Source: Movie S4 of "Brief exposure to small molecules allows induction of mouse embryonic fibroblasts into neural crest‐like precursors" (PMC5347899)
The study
The authors treat cultured mouse embryonic fibroblasts (MEFs) with cocktails of small molecules, applied briefly and step by step without viral gene transfer, and test what this does to the identity of the cells.

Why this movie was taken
It follows live MEFs during the chemical treatment; a separate movie shows untreated control cells. The MEFs come from transgenic mice carrying EGFP under the Nestin gene promoter/enhancer, so green reports activity of this neural regulatory sequence. Cells were on gelatin-coated 24-well plates. The protocol is VPA, CHIR99021, 616452, forskolin and tranylcypromine for 2 days, then VPA, dorsomorphin, SB431542, forskolin and tranylcypromine for 1 day. Single panel, EGFP fluorescence only, IncuCyte ZOOM. Images every 30 min over a stated 70 h after adding the chemical medium; no clock is printed, and the file has 103 frames, fewer than expected for that interval, so time per frame is unsure. Field 1.70 x 1.27 mm; scale bar 300 µm.

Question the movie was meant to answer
What happens to the Nestin-EGFP signal, and to the cells that carry it, during the chemical treatment?

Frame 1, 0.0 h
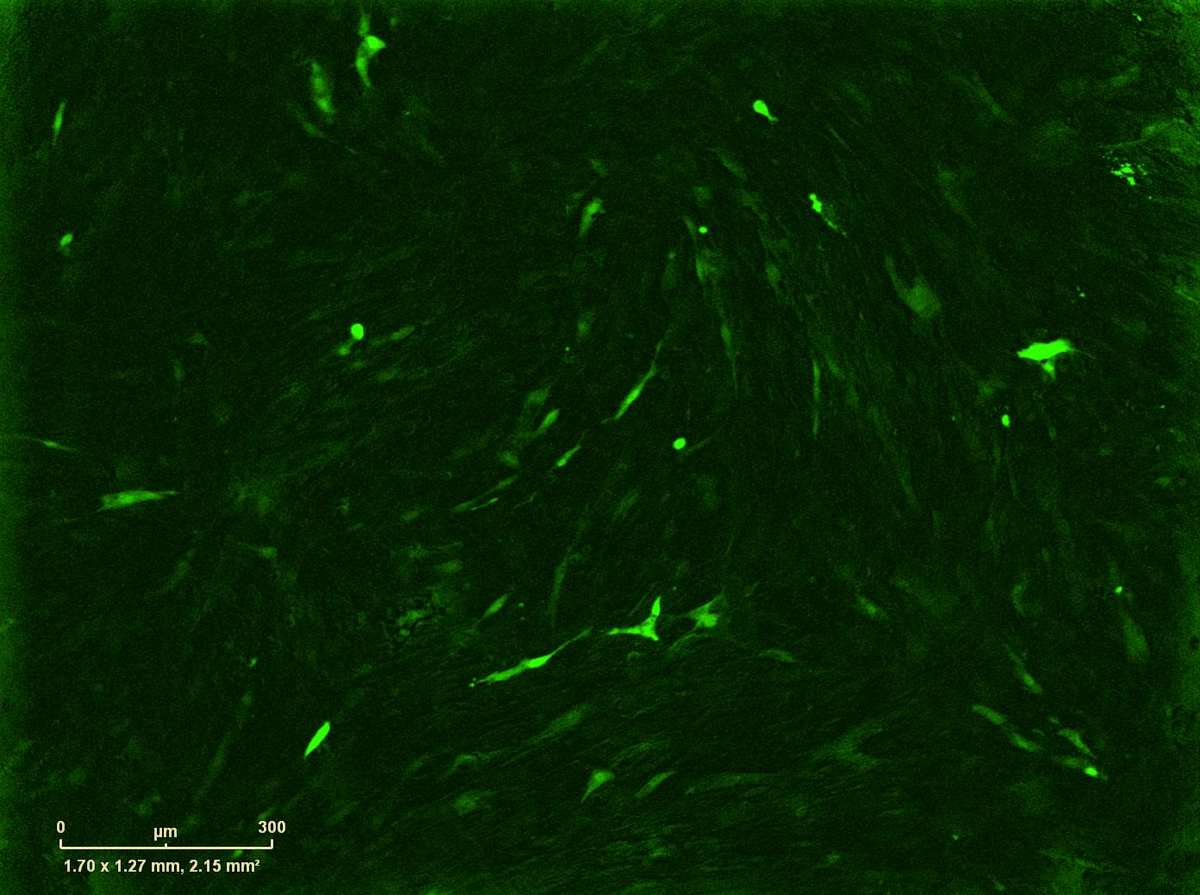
The culture is a confluent sheet of embryonic fibroblasts, a mixed mesenchymal population in which the Nestin promoter/enhancer is mostly quiet but already active in a minority of cells. The dim, aligned spindle shapes sweep in curved streams, as crowded fibroblasts do when they orient along their neighbours; their faint signal could be low reporter activity, autofluorescence or both. A few dozen cells stand out with much stronger EGFP, some long and bipolar, some branched, so reporter activity at the start is uneven from cell to cell. These may be Nestin-expressing progenitors known to occur in embryonic tissue, such as neural crest, muscle or perivascular derivatives, and elongated shape alone does not make them neural. The few compact, very bright round cells may be dividing, detaching or dying.

The cocktail should loosen chromatin repression (VPA on histone deacetylases, tranylcypromine on LSD1), activate Wnt signalling (CHIR99021), raise cAMP (forskolin) and block TGF-β receptors (616452), which help sustain fibroblast identity; dorsomorphin later adds BMP inhibition. The test is whether dim cells switch the reporter on, or whether cells already bright simply survive, divide or migrate. EGFP is stable, so it will lag behind promoter changes, and VPA can also raise transgene expression nonspecifically.

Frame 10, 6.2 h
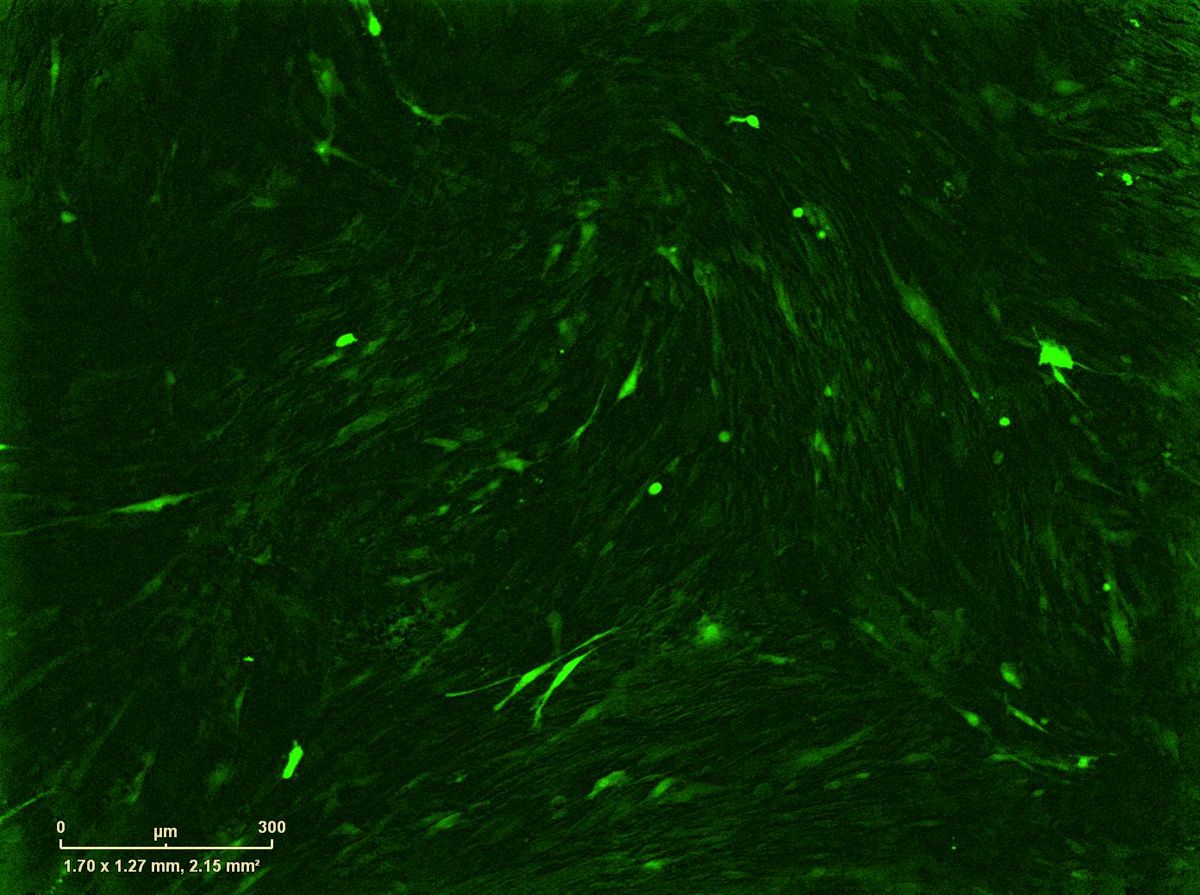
The Nestin promoter/enhancer is already becoming more active across the culture in these first hours, while the cells that carried EGFP from the start move and reshape. Clearly bright bodies rise from about 57 at the start, and from 74 at 2 h, to 90 by 6.2 h, and the total signal above background climbs with them. The untreated field also gains in the first 2 h, so that part may be warming or focus, but it then stops rising. Stronger chromatin access under VPA and tranylcypromine could explain the treated gain; EGFP's lag makes it gradual.

The branched bright cell beside the long bipolar one withdraws its side arms, becomes a spindle and glides about 130 µm to lie alongside its neighbour, roughly 20 µm/h if the time labels hold. Its branches were therefore a passing migratory shape and say little about neural identity. Another bright spindle rounds up by about 4 h and then lengthens again with no visible daughter. Forskolin-raised cAMP can relax actomyosin and favour thin processes, but ordinary fibroblast motility would look the same. Several compact round cells stay round for hours, too long for normal mitosis, so they are probably loosely attached or dying.

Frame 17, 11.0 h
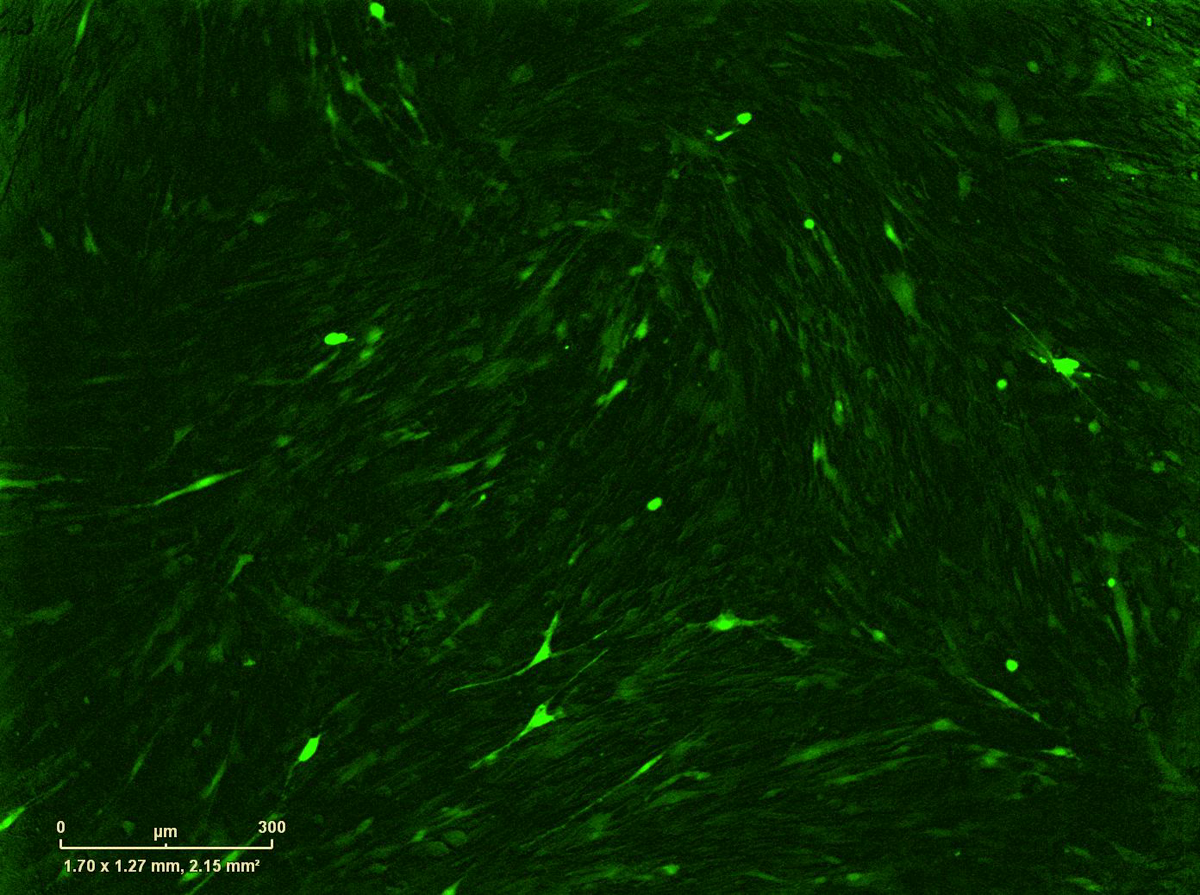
More fibroblasts are lighting up the Nestin reporter while the first EGFP-bright cells keep moving and reshaping. Clearly bright bodies grow from about 90 to 114 since 6.2 h, mostly moderately bright spindles scattered among the dim streams. Narrowing or rounding alone would only concentrate existing EGFP, but here the bright area and the summed signal also grow, so net EGFP accumulation is the better reading. New promoter activity, less repression of the transgene or slower EGFP loss could each supply it.

The two spindles that had come together lie alongside, with crossing processes, until about 8 h, then repolarise and part, ending with their bodies roughly 95 µm apart. Each pulls in some processes and extends others. Separation after contact resembles contact inhibition of locomotion, known in fibroblasts and neural crest cells, but chance crossing would look similar. The pairing was therefore transient, with no sign of a lasting connection.

Other shapes are equally reversible: one bright cell shortens to a compact form near 8 h and re-elongates without a visible daughter. A large bright cell contracts to a smaller body with thin processes, with small bright pieces beside it by 11.0 h.

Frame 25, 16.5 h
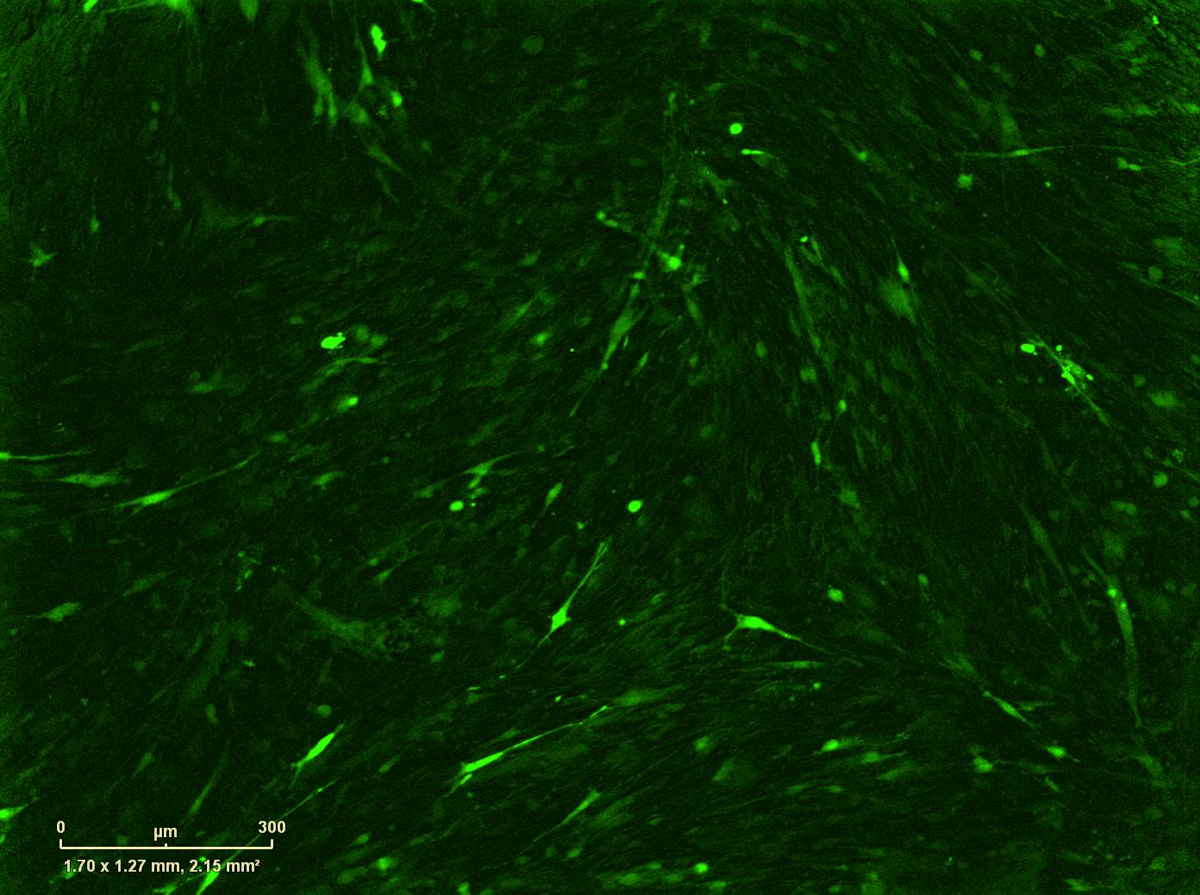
Reporter activity keeps spreading through the sheet as some of the original EGFP-bright cells move off or die. Clearly bright bodies rise from about 114 to 131 since 11.0 h, more than double the start, and summed signal rises too, so losses of old carriers are being outpaced by cells gaining EGFP. The gain is slow and scattered, as expected when single fibroblasts reach visible levels at different times.

The two spindles that parted keep going opposite ways along the fibroblast stream. The lower one travels roughly 100 µm, about 20 µm/h if the time labels hold, and draws out a long, thin trailing process with small bright beads near its tip. The upper one keeps a long, thin rear process, which looks patchy by 16.5 h, and lengthens its front one. Neighbouring fibroblasts probably guide the direction, so these thin processes still look migratory rather than neuronal.

The large bright cell with thin processes blebs by about 12 h and then breaks into bright fragments, most likely by apoptosis, so its earlier contraction was probably the start of dying. One compact round cell disappears after 14.4 h, presumably by detaching. Drug toxicity or background death could explain these losses.

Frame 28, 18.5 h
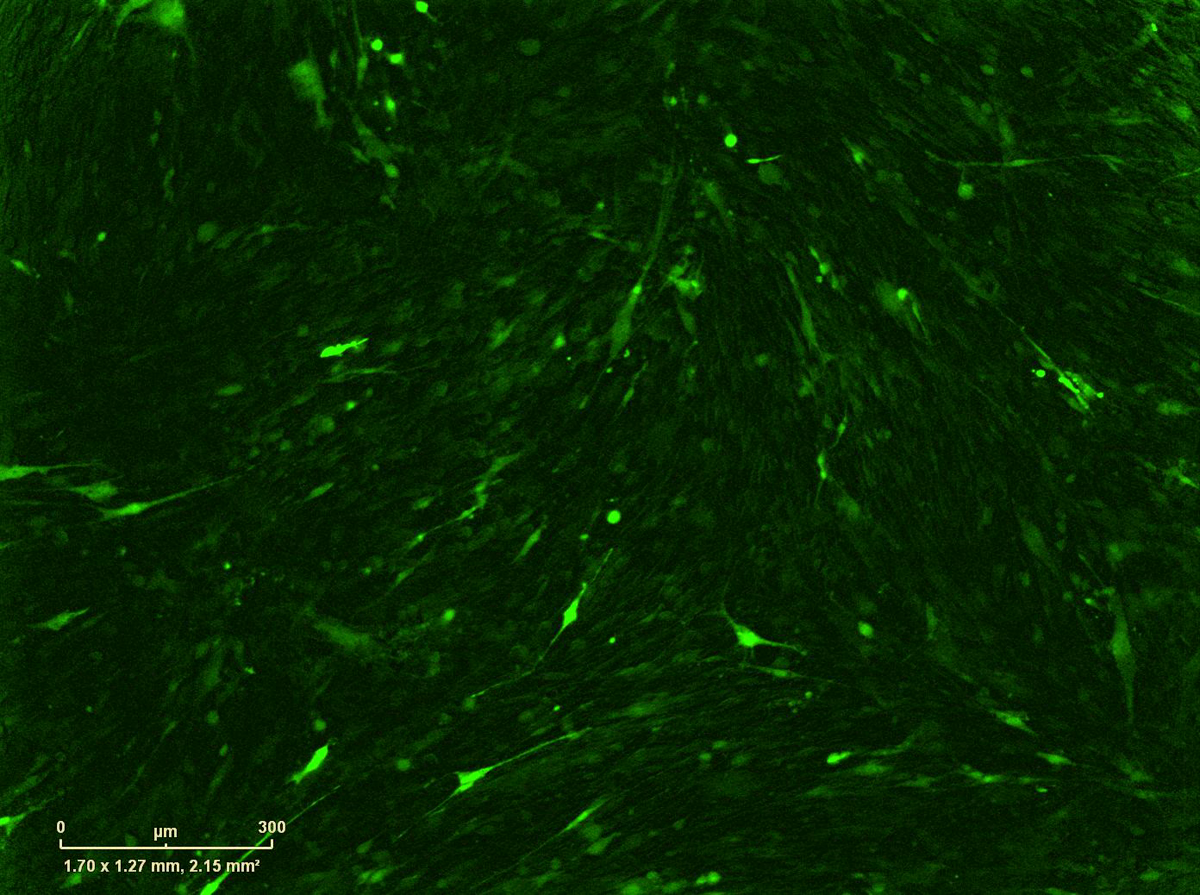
The number of Nestin-EGFP-bright cells holds near its raised level over these 2 h, at about 130 bright bodies, while the carriers remodel their processes and move less. Of the two spindles that parted, the upper one barely travels. Its thin rear process, patchy at 16.5 h, is a continuous strand of over 150 µm at 17.2 h, so it has lasted for hours, while its forward process thins and shortens. The lower spindle broadens its leading end and advances roughly 25–30 µm, slower than before. The nearby branched cell shortens a long arm and puts out small new protrusions. These changes fit fibroblast-like polarity searching, perhaps aided by cAMP, better than directed neurite growth.

One compact bright cell spreads an irregular edge, so compact cells are not all dying. A dim, spread cell condenses and looks like a touching pair at 17.8 h, possibly a division, but only one clear body remains at 18.5 h. Its brightening may just be rounding. The fragmented cell stays as debris, as expected after death.

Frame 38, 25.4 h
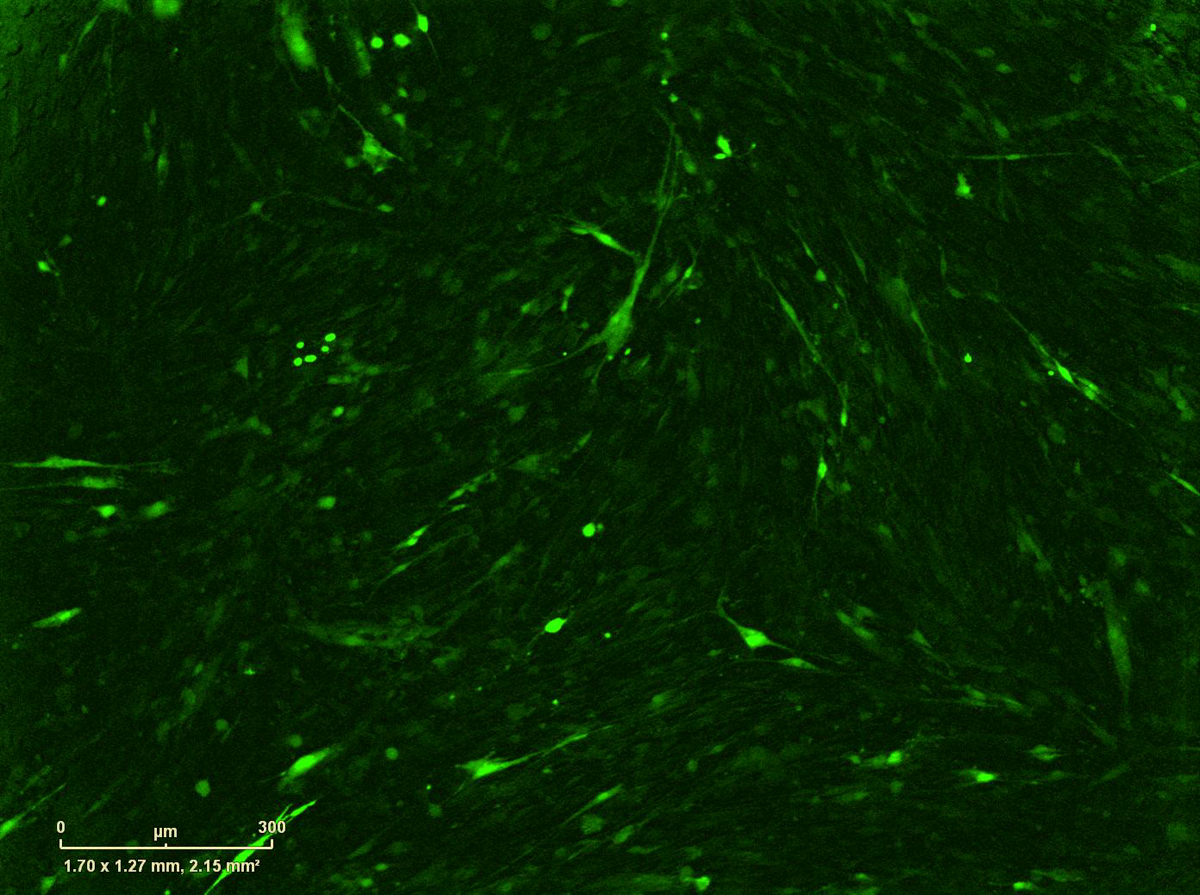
A fibroblast can now be followed gaining Nestin-EGFP in place. The broad central spindle, barely brighter than the sheet at 13–19 h, roughly doubles its signal by 25.4 h while keeping about the same outline. Narrowing would not do that, so the cell is probably making EGFP, although touching neighbours could add a little. Across the field, bright bodies reach about 150 near 22 h and then ease to about 138, so gain and loss run side by side.

The losses continue: a compact bright cell breaks between 20.6 and 23.3 h into several small, unequal bodies that persist, most likely by apoptosis, so the irregular edge it showed earlier was probably early blebbing. The upper spindle rounds by 20.6 h, leaving a row of beads where its rear process ran, and stays mostly compact for nearly 5 h without visible daughters. That is long for normal mitosis, so it has probably lost adhesion or is stressed. The lower spindle advances along its own process and then partly backs up.

Beside the broad spindle, a brighter cell has crossed over from a neighbouring cluster, about 110 µm in 6 h, so not every new bright cell is an induced one. A touching pair of dim round cells at 22.0 h suggests division.

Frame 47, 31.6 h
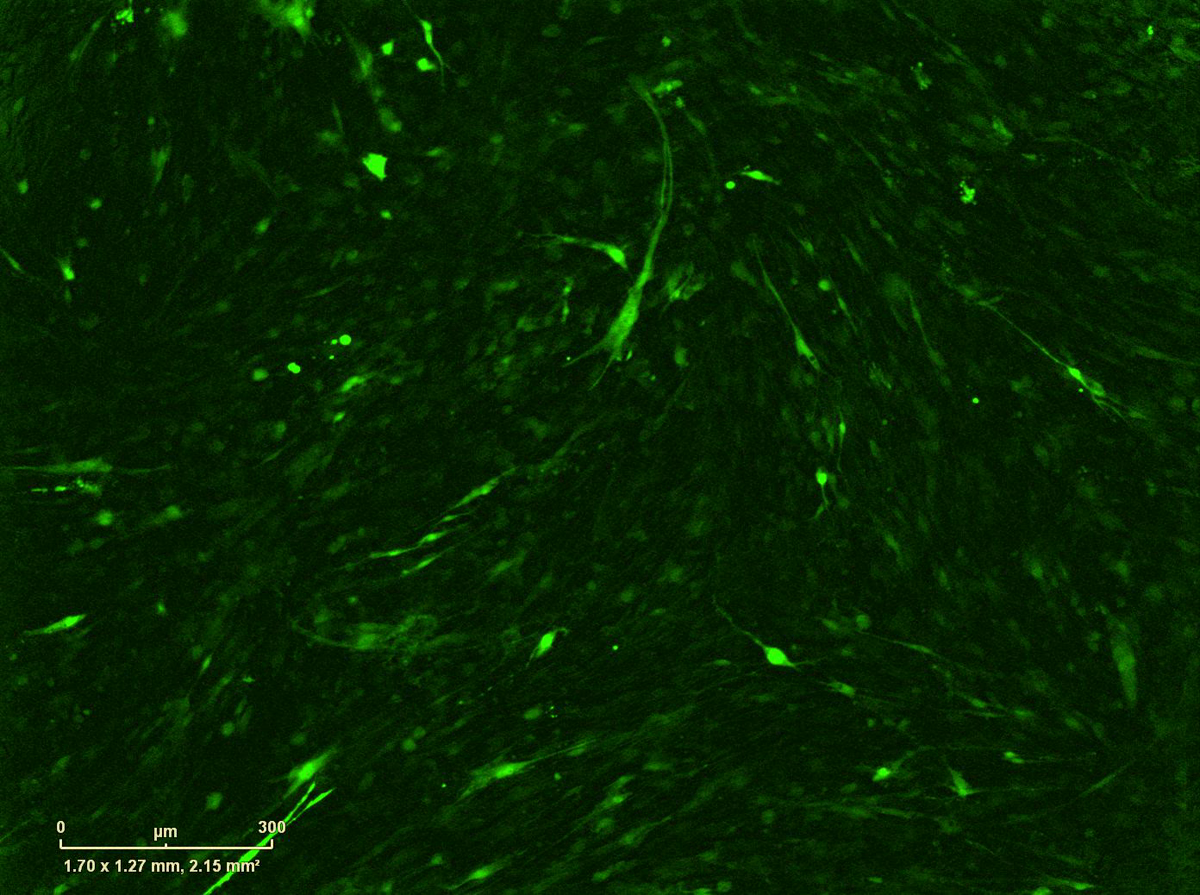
Reporter activity is at a pause in numbers but still building in some cells. Bright bodies stay near 140 since 25.4 h, as new and lost ones balance, while the broad central spindle gains roughly another 15% in place. Just toward the lower left, several dim spindles have lined up and brightened into a chain along the stream, which could reflect guidance, shared induction or both.

Two neighbouring compact cells take opposite paths. One is gone by 27.5 h, most likely detached; the other re-extends, broadens by 29–30 h, then narrows again. Prolonged rounding can thus be reversible, and compactness alone is weak evidence of dying. The branched cell in the upper left withdraws its long process and contracts into a brighter body, probably by concentrating existing EGFP. The long-tracked lower spindle spreads and looks dimmer, the opposite effect, so brightness in a single cell must be read with its area.

Next to the broad spindle, a cell lengthens its trailing process, while a spindle farther right has a long, thin process toward the upper left by about 29 h. These changes fit fibroblast-like polarity cycles, with cAMP a possible contributor. A bright cell in the upper right becomes granular and a spindle at the left edge breaks into beads, probably both dying.

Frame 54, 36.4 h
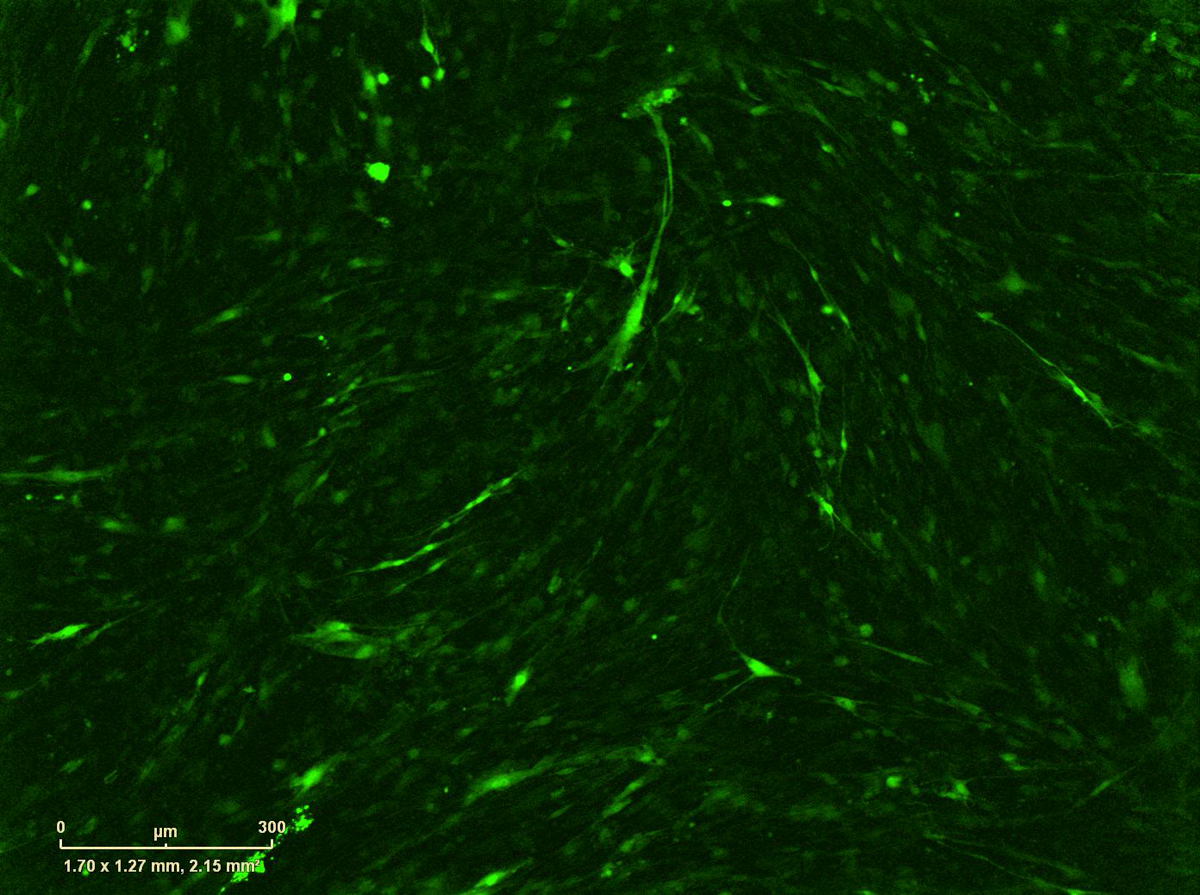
Nestin-EGFP is rising again in surviving cells even as others die. Bright bodies increase from about 140 to 155 since 31.6 h, and the broad central spindle brightens by a further tenth or so without spreading or shrinking much. The cells of the chain also stand out more as separate bright bodies. Gradual EGFP accumulation explains this better than compaction, because summed signal rises with the count.

The very long spindle in the lower-left corner, still intact at 33.6 h, has broken into bright clumps by 34.3 h, which fits apoptosis. The granular upper-right cell condenses into a small round body and is gone by 36.4 h, supporting the earlier reading of death.

The branched cell that lay near the two parted spindles keeps its long curved process, and by 35.7–36.4 h its body turns triangular and sends a new thin arm to the lower left. The lower spindle itself stays farther left, broad and diffuse. The cell beside the broad central spindle trades its long process for short spikes, and a compact cell to the right respreads into a branched form. These shapes look neurite-like, but similar arms have been withdrawn before.

